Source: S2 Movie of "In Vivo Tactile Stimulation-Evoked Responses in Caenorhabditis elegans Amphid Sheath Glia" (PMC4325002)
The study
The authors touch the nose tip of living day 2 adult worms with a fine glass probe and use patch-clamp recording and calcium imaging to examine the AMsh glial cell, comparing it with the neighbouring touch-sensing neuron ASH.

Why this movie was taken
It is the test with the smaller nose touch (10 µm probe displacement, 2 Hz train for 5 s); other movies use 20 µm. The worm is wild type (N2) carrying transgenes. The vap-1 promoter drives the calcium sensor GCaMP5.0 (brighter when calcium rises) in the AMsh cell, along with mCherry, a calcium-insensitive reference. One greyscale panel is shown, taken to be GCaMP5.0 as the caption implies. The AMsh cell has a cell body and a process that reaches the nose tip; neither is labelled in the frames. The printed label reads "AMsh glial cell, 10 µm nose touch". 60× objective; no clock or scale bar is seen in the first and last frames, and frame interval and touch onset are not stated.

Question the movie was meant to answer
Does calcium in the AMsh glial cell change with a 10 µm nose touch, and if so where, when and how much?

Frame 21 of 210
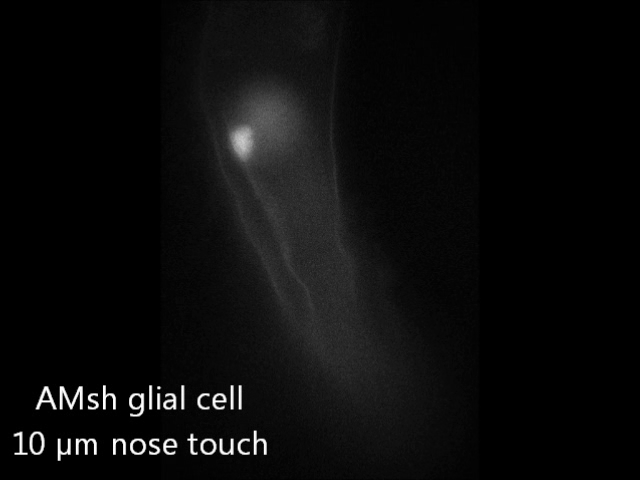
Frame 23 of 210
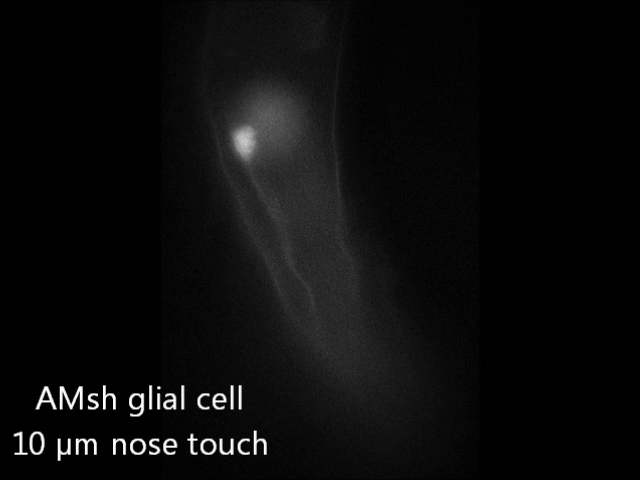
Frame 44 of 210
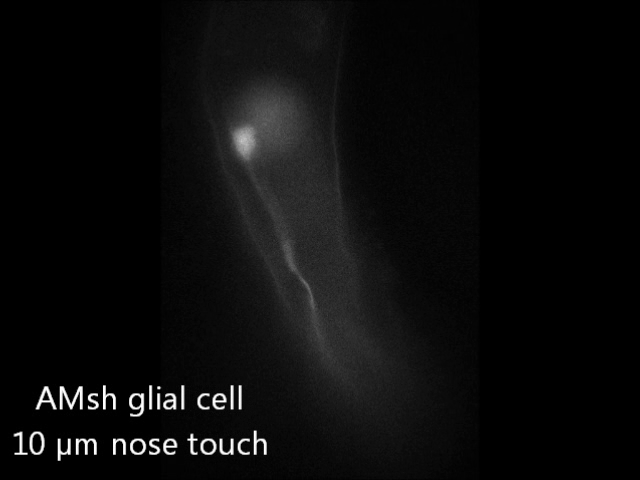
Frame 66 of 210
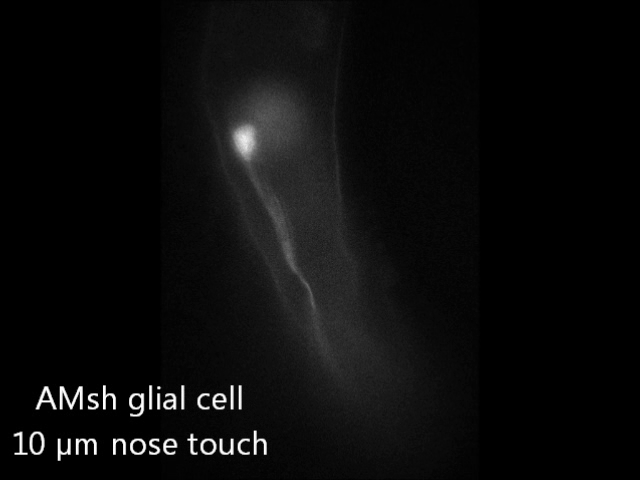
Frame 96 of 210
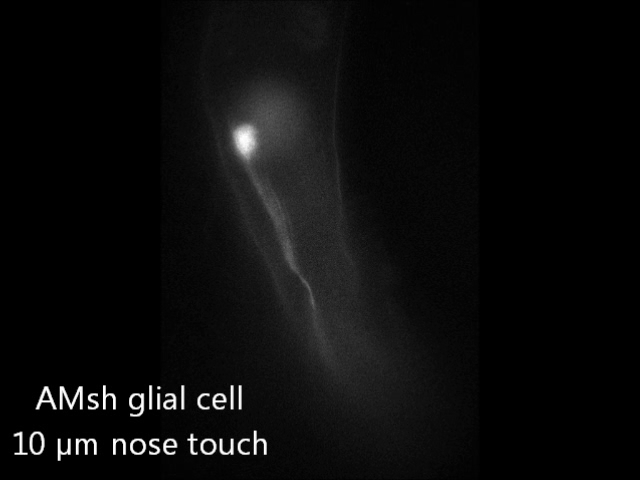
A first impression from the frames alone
A slow calcium wave runs from nose to cell body and still lifts the much larger cell body strongly. In the frames, GCaMP5.0 brightens at the nose end at 36, in the forward process at 40, in the middle by 44, along the rear from 49, and in the cell body from 57. The cell body peaks near 83 at about half again its level just before the wave. From established knowledge, voltage would normally spread through a cell this size almost at once, and calcium diffusing from a thin process into a large cell body would be diluted. I infer a regenerated wave, through store release or voltage-gated calcium entry along the process, rather than only a local touch signal. The background asks where and when calcium rises but does not predict a travelling wave.

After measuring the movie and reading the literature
Slow calcium wave crosses a touch-sensing glial cell
After a touch to the worm's nose, calcium rises first at the nose end of a glial cell and creeps back to its cell body over roughly 15 seconds, as the authors already reported; the wave slows on the way, and these movies cannot tell whether it is actively regenerated or simply spreads.

What decides the reader's mechanism is missing: no movie here blocks stores or voltage-gated channels, so regeneration is untested. What can be tested is the wave itself and its timing.

The wave is real. When the nose is touched, the amphid sheath glial cell brightens from the nose backwards. Only 49 of 210 file frames are distinct. Half-rise moves in order from nose to cell body over about 7.5 images, near 15 s if each image is 2 s, and the cell body gains 38-46%. That interval rests on an imperfect match to S3A Fig. Fading background and one early jump do not explain it.

An ordered front appears in 3 of 3 cells whose process could be followed, one here and two in the 20 µm movie. A nose-to-soma delay appears in 4 of 4 cells, but under amiloride the front between could not be followed. In the one ASH movie the soma rises one image before the dendrite.

The source paper already reports this. It says the signal "clearly propagated" from nose tip to cell body, with a delay of 13 ± 1 s (n = 10), and Fig 3D shows a larger rise in the cell body than in the process. I also opened Figs 1, 2, 4 and S2, S3; only Figs 3, 4 and S3 show calcium.

How the signal travels stays open. In 3 of 3 cells distance-squared timing fits better than constant speed, and in these two movies the forward process fades more than the rear, as a spreading signal would. Against that reading, a two-speed front fits equally well; the forward process does not fade in the amiloride movie; signal height holds through the middle process here; and passive models need D of about 60-220 µm²/s or an extreme source. A sensor-saturating source does fit arrival within about 1 s, so regeneration is not required. The dilution argument is weak: rough outlines put the cell body at about 1.5 times the process volume, an uncertain estimate.

The nearest later paper opened, PMC9247319, shows that glial EGL-19 supports much of the touch-evoked rise, without timing the front in the passages read. I put spread with graded amplification at 0.45, regeneration at 0.3, diffusion alone at 0.2. Faster ratio imaging in egl-19, itr-1 and unc-68 glial knockdowns would decide. The finding is confirmed, published, and of modest interest; only the slowing is left as new, in three cells.

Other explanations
1. Regenerated wave (the reader's inference), 0.3. For: signal height holds or grows through the middle process here (dF 9 to 21 grey levels); passive spread needs fast D or an extreme source; EGL-19 is needed for much of the touch response; a regenerated wave that slows where the process thickens fits the two-speed lines. Against: no single constant speed in 3 of 3 cells; amplitude falls from nose to rear in S1 (3.3 to about 1.1 and 0.6-0.7). The dilution argument is weak or untested: rough outlines give a soma only ~1.5 times the process volume, though blur inflates the thin process.
2. Voltage spread alone, 0.03: predicts near-synchronous rise, as in ASH (1 movie), not AMsh.
3. Motion, focus or bleaching, 0.02: movement here precedes the response; S1 moves at touch onset (7 px), but its front continues for many images; the paper's mCherry trace is flat (Fig 3B).
4. ASH drives the glia: the paper's amiloride result argues against it.

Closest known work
Nearest: PMC4325002 (source, opened): same wave, same delay, same strong soma rise. Left as new: only the slowing of the front and the forward/rear difference in decay, in 3 cells of 2 movies. PMC9247319 (opened, keyword passages): egl-19 mutation or glia-specific RNAi reduces touch-evoked AMsh calcium; rises reported in soma and processes, no propagation timing in the passages read; this already covers much of the reader's egl-19 test. PMC12231307 (opened, keyword passages): AMsh touch calcium does not need pezo-1; no propagation in those passages. PMC11830769 (opened): no match for AMsh, sheath or propagation. PMC2729924 (search result only): itr-1 in nose-touch avoidance. PMC8813913, PMC8844900: not in the open collection, not read.

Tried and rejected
Linear reading of half-rise times implied diffusion too fast for buffered calcium and would have favoured regeneration; dropped because indicator saturation shifts half-rise forward. The diffusion run in a check used a poor threshold and printed zeros; redone. Claiming square-root timing as proof of diffusion: rejected after two-speed lines fitted as well. Following a front in S5: failed. A second defocused streak at the nose rises at f36 and fades while the dim blob beside the soma only declines; the blob's identity is unknown, so a failed wave in the other cell is not claimed. First S1 ROIs were misplaced, replaced; a briefly held S1 image was then corrected in the time axis.

